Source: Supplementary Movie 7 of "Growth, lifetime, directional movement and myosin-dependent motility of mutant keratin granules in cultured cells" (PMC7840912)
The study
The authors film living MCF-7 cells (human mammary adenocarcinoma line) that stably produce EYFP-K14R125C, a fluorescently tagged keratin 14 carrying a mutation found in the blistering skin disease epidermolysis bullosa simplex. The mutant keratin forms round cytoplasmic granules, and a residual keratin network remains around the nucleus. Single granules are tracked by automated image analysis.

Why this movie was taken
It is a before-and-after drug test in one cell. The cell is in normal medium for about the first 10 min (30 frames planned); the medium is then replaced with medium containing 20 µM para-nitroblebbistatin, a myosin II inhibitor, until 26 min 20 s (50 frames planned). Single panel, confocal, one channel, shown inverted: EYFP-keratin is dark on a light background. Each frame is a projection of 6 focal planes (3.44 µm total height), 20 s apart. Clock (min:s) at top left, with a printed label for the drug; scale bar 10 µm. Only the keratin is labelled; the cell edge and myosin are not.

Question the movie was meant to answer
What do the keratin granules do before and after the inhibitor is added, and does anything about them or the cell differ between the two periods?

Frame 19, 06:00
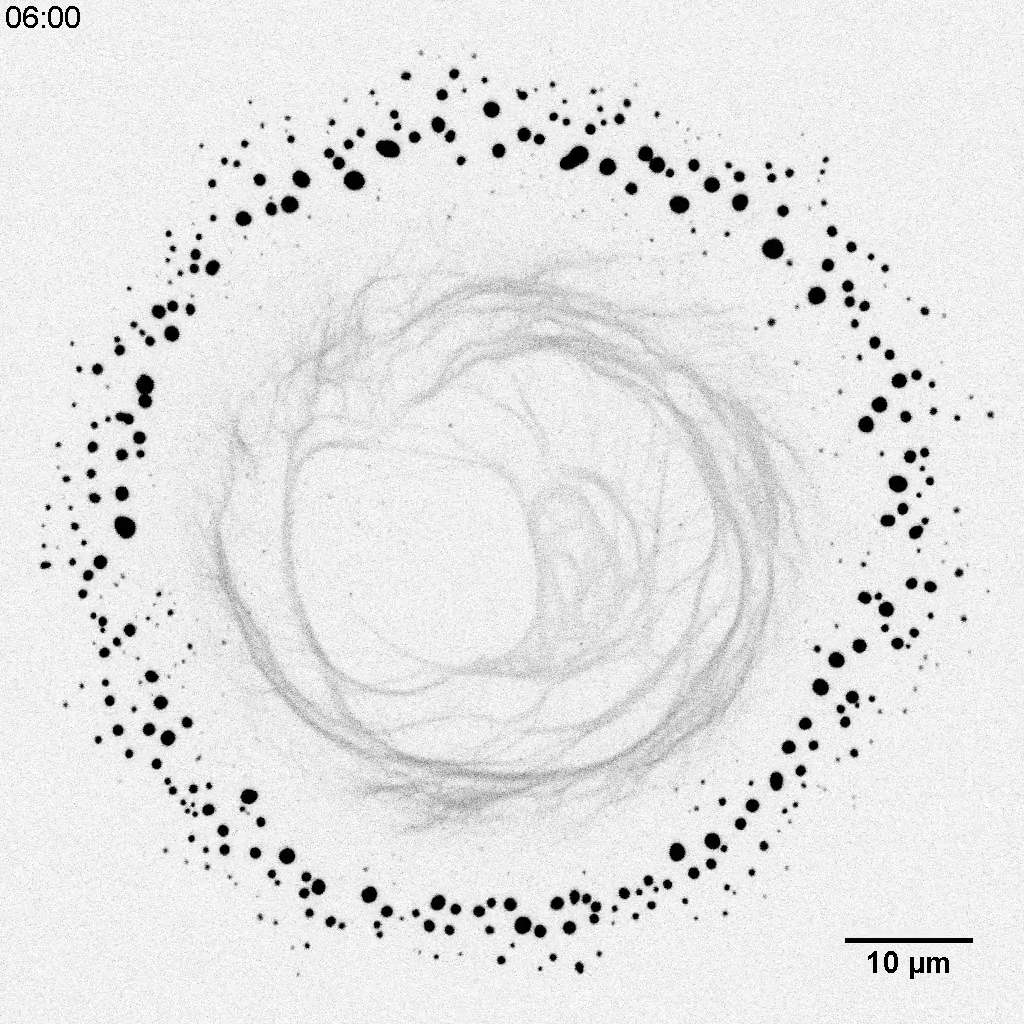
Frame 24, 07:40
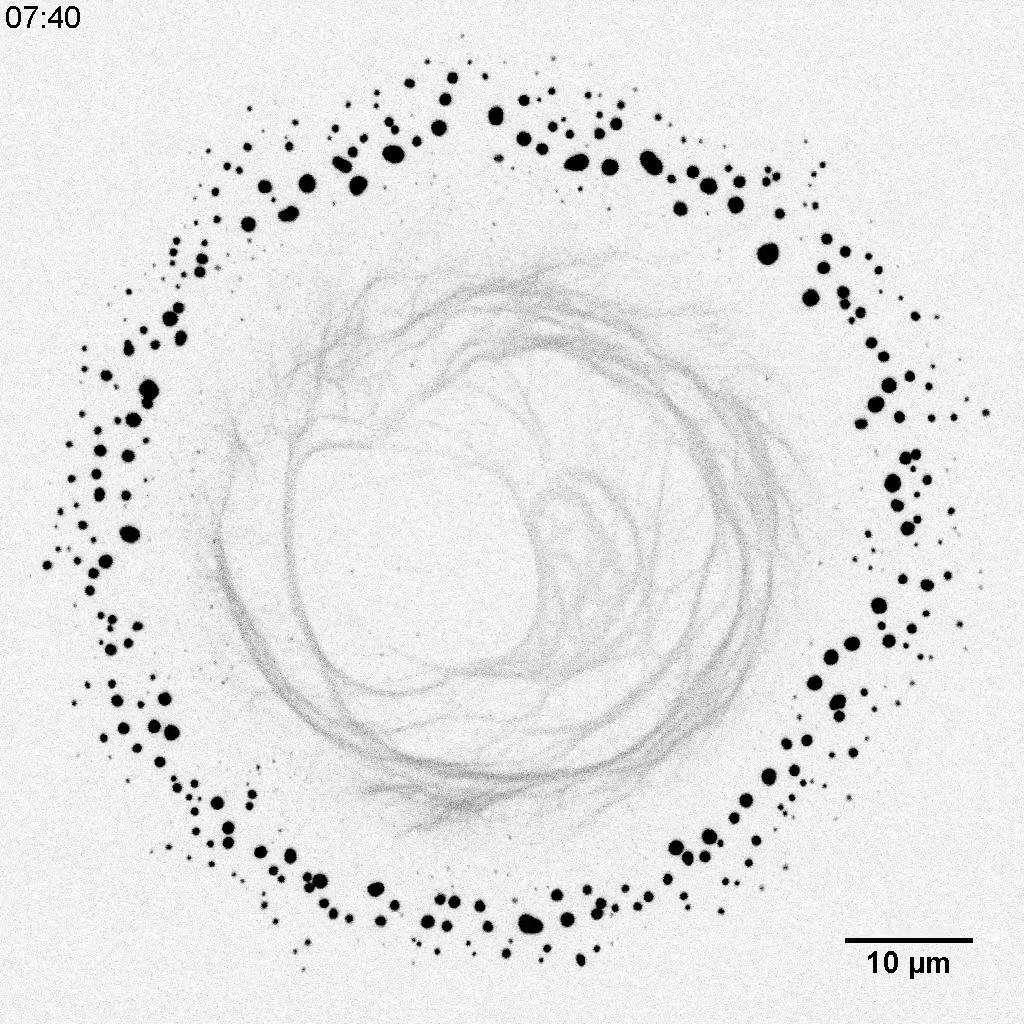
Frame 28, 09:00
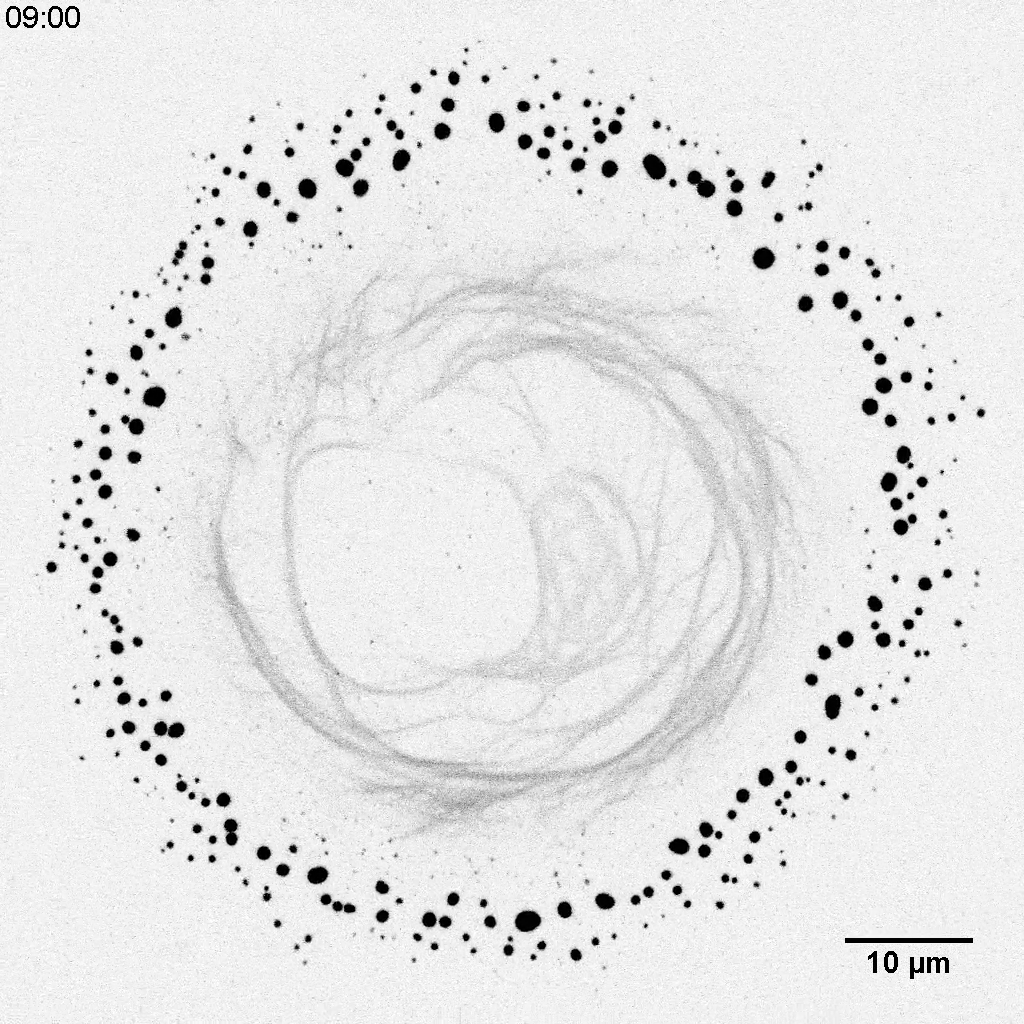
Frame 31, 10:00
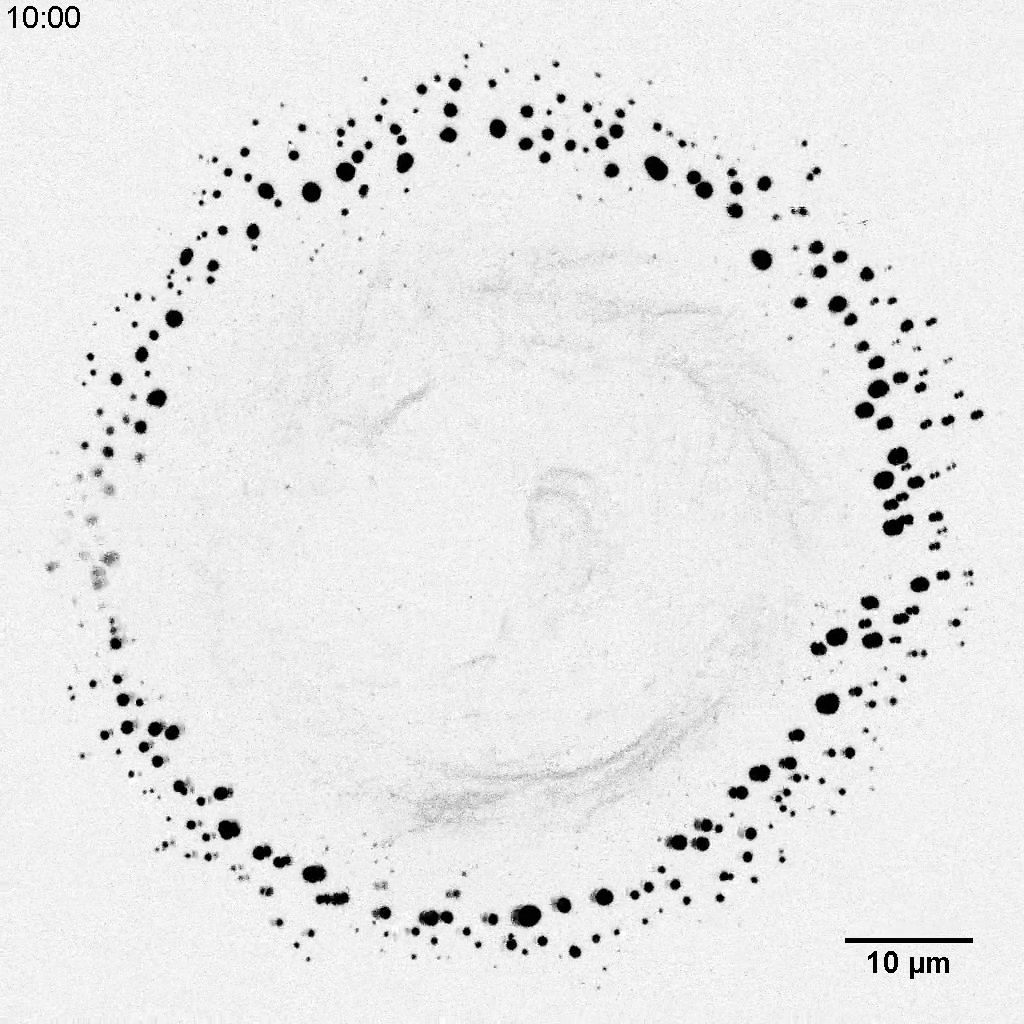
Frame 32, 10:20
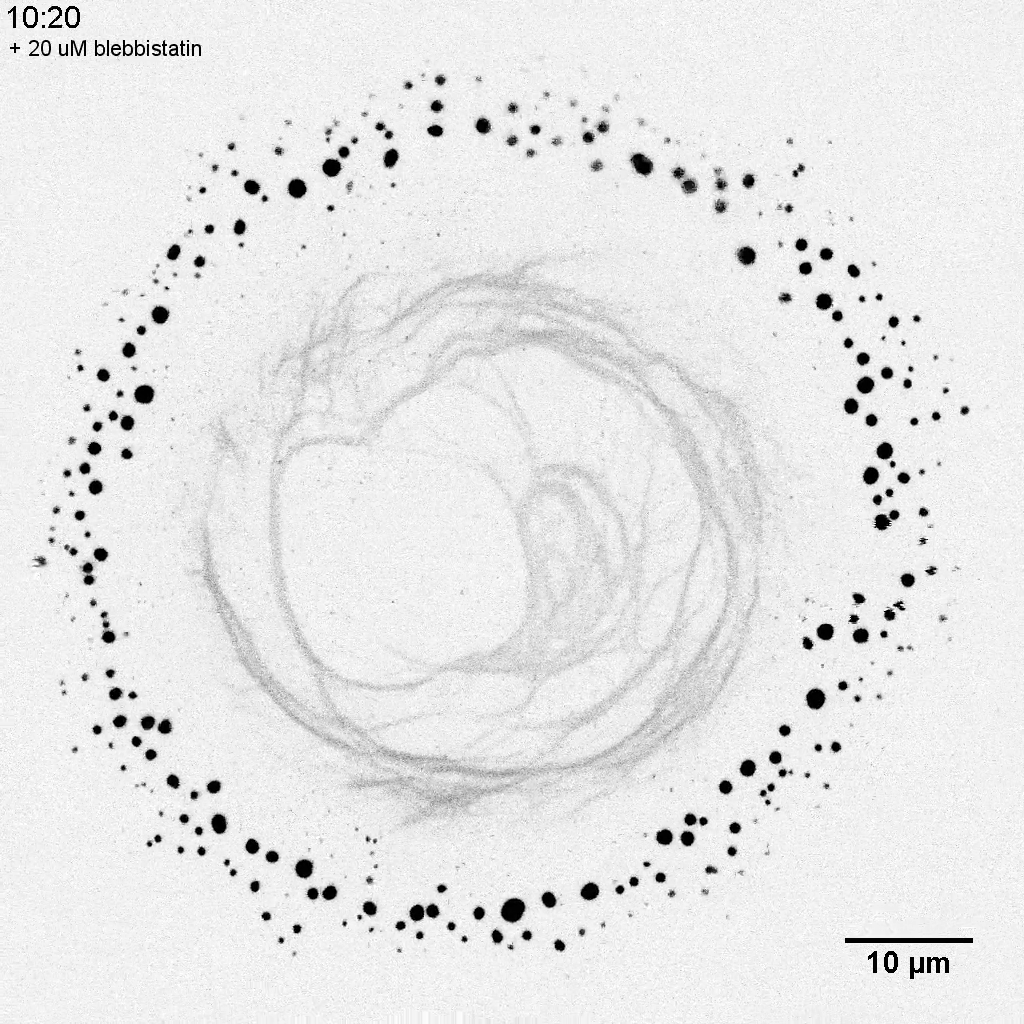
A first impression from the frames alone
Some fused granules stay elongated for minutes and dissolve without becoming clearly round. Frames: two neighbouring pairs touch or join around 05:00-07:20. One product is still elongated at 08:00, then has lost most of its size by 09:00. The other is clearly oval from 07:20 through about 13:20, only becomes rounder near 14:40, and dwindles by 18:40. Other pairs in the same belt round within 80 s, and the large pair that joined near 24:20 is a short oval after 2 min. Relaxation time therefore differs widely between granules in one cell. Inference: some inner-rim granules may have aged into a stiffer, partly gelled or filamentous state, and hardening could come before disassembly. Size alone or stretching by surrounding actin could also hold the shape.

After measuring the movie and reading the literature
A few large merged keratin granules round slowly
In this one cell, most merged mutant-keratin granules became round within about a minute and 5 of 88 took 160 seconds or more; the two granules first singled out did become nearly round before vanishing, and why a few are slow was not tested.

No test of what sets the speed of rounding was possible here: the movie shows only keratin, as a saturated projection, without recovery measurements, actin or granule height. What follows is about shape.

Mutant keratin granules touch, merge and become round. The first reader noticed two merged granules that stayed long for minutes and suggested that old granules stiffen before dissolving. The slow rounding is real. Granule A joined at frames 16-17 and was still half again as long as wide at frame 25. Granule B coalesced at frames 21-22, then stalled at an aspect ratio near 1.4 from 08:20 to 13:00. The headline fails for both: A reached 1.12-1.28 while shrinking away, and B reached 1.10 by 15:00, minutes before it vanished. Two other fusions, however, kept a mild oval of about 1.2-1.4 while dissolving, and such shapes are common among the largest granules.

Of 88 fusions that rounded in this cell, the median took 60 s; 5 took 160 s or more, and 2 of those are poor cases. B, at 440 s, is the outlier. In this cell larger and more equal pairs are weakly slower. That size effect was absent in Movies 1 and 10, where none of 425 completed fusions exceeded 100 s, although 18 further candidates had too little follow-up. Size alone therefore does not explain B.

The hardening idea predicts slow rounding in granules about to dissolve. Nineteen that were already shrinking rounded in 20-100 s, 10 of them at 20 s, and slow fusions were not nearer the inner rim. This counts against it, but shrinkage can shorten the measured time, and one unfinished pair, still oval at the end while shrinking, was left out of that test. The drug does not clearly matter: 41 fusions before it and 43 after rounded in similar times.

I prefer, at about 45%, slow relaxation of a few large products by resistance from their surroundings or ordinary viscoelasticity; this is inference. For B, two granules overlapping in height remain possible (about 20%), since a defocused frame shows two dark lobes.

The paper counts fusions but, in the text, supplement and Figs 2 and 7 that I examined, does not measure rounding; the plot from this movie omits merging tracks. Slow rounding set by the surroundings is known for nucleoli, and viscoelastic behaviour for condensates and stress granules. What is left as new is a set of rounding times for these granules, with a slow tail seen in one cell.

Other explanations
1. Ageing/gelling before disassembly (about 12%). FOR: B's plateau; two fusions keep AR about 1.2-1.4 while dissolving; the last bottom pair is still 1.43 while its area falls 2.57 to 2.08 µm2, and, being unfinished, it is excluded from the test below. AGAINST: 19 completed fusions already shrinking rounded in 20-100 s, 10 of 19 at 20 s, growing ones median 60 s; rounding time correlates positively with growth (0.22, p=0.04; partial r +0.37 given size); slow ones are not deeper in the belt (p=0.90), and given size inner ones are if anything faster (partial r -0.28). Shrinkage itself can shorten the time to AR<1.25. Granule age not measured; FRAP impossible here.
2. Two granules overlapping in height, for B (about 20%). FOR: pear outline at fr 33-40 and two dark lobes in the defocused fr 32. AGAINST: a neck fills over fr 20-24 to a convex outline (solidity mostly 0.95-0.98) that later becomes round. Not resolvable in a saturated projection of 6 planes.
3. Growth or an unseen extra merger keeping B long (about 10%). FOR: area rises 2.16 to 2.5 µm2 over fr 22-33. AGAINST: no third granule seen joining.
4. Actomyosin stretch relieved by the drug (about 8%). FOR: B rounds about 3 min after the drug; 3 of the 5 slow fusions are pre-drug, with 1 at the change and 1 after; large isolated granules are less oval after it (median AR 1.24 against 1.35 at 2-3 µm2; repeated frames of few granules). AGAINST: B's plateau starts before the drug; rounding is similar overall (41 pre, median 60 s; 43 post, 40 s; tau/L 26 against 23 s/µm). No DMSO movie available.
5. Threshold, saturation or drift alone (about 5%): plateau survives five thresholds. Fr 30-32 are disturbed by the medium change (up to 14 px shift).

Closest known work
Nearest opened for the phenomenon: PMC6879204 (passages): nucleoli in living cells fuse with a neck visible for minutes and round up over hours, the time set by the surrounding nucleoplasm. Same: slow rounding after fusion with external resistance. Different: another body, and resistance is measured there but only inferred here.
PMC7840912 (source, opened): same cells and movie; fusions counted, shape not measured.
PMC8514506 (opened, passages): fusion time proportional to radius in vitro, governed by shear relaxation in viscoelastic droplets; reports PGL-3 relaxation slowing to 11 min with ageing. Different: in vitro, ms to s.
PMC10191439 (opened, passages): live-cell stress granules are viscoelastic with non-spherical base shapes and widely varying mechanics. Different: no keratin, no fusion kinetics.
PMC7177522 (opened, passages): model and movies of K14 R125P particles; no rounding in the passages read.
PMC8613291, PMC11788481: abstracts only.
Left as new: rounding times for fused K14R125C granules in this cell and a short slow tail (5 of 88). The older FRAP work on this cell line (reference 9 of the source) was not found by search and not read.

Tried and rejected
Threshold sweep 15-180: plateau remains. Radial depth: no simple correlation (rho -0.05, p=0.66). Drug effect on rounding: none clear. Power law tau~L^1.2 with very large scatter (sd 0.96 in ln tau), so linear viscous scaling is neither shown nor excluded. Size dependence in Movies 1 and 10: absent (p=0.40, 0.26). Isolated-granule baseline AR: median 1.08-1.11 below 1.5 µm2, 1.18 (pre) and 1.11 (post) at 1.5-2, 1.35 and 1.24 at 2-3 µm2, so AR near 1.3 is common among the largest granules. False positives: fr 28 (y183, x701) was a contact that never merged; 1 of 8 events re-inspected. FRAP, actin label and granule age could not be tested.

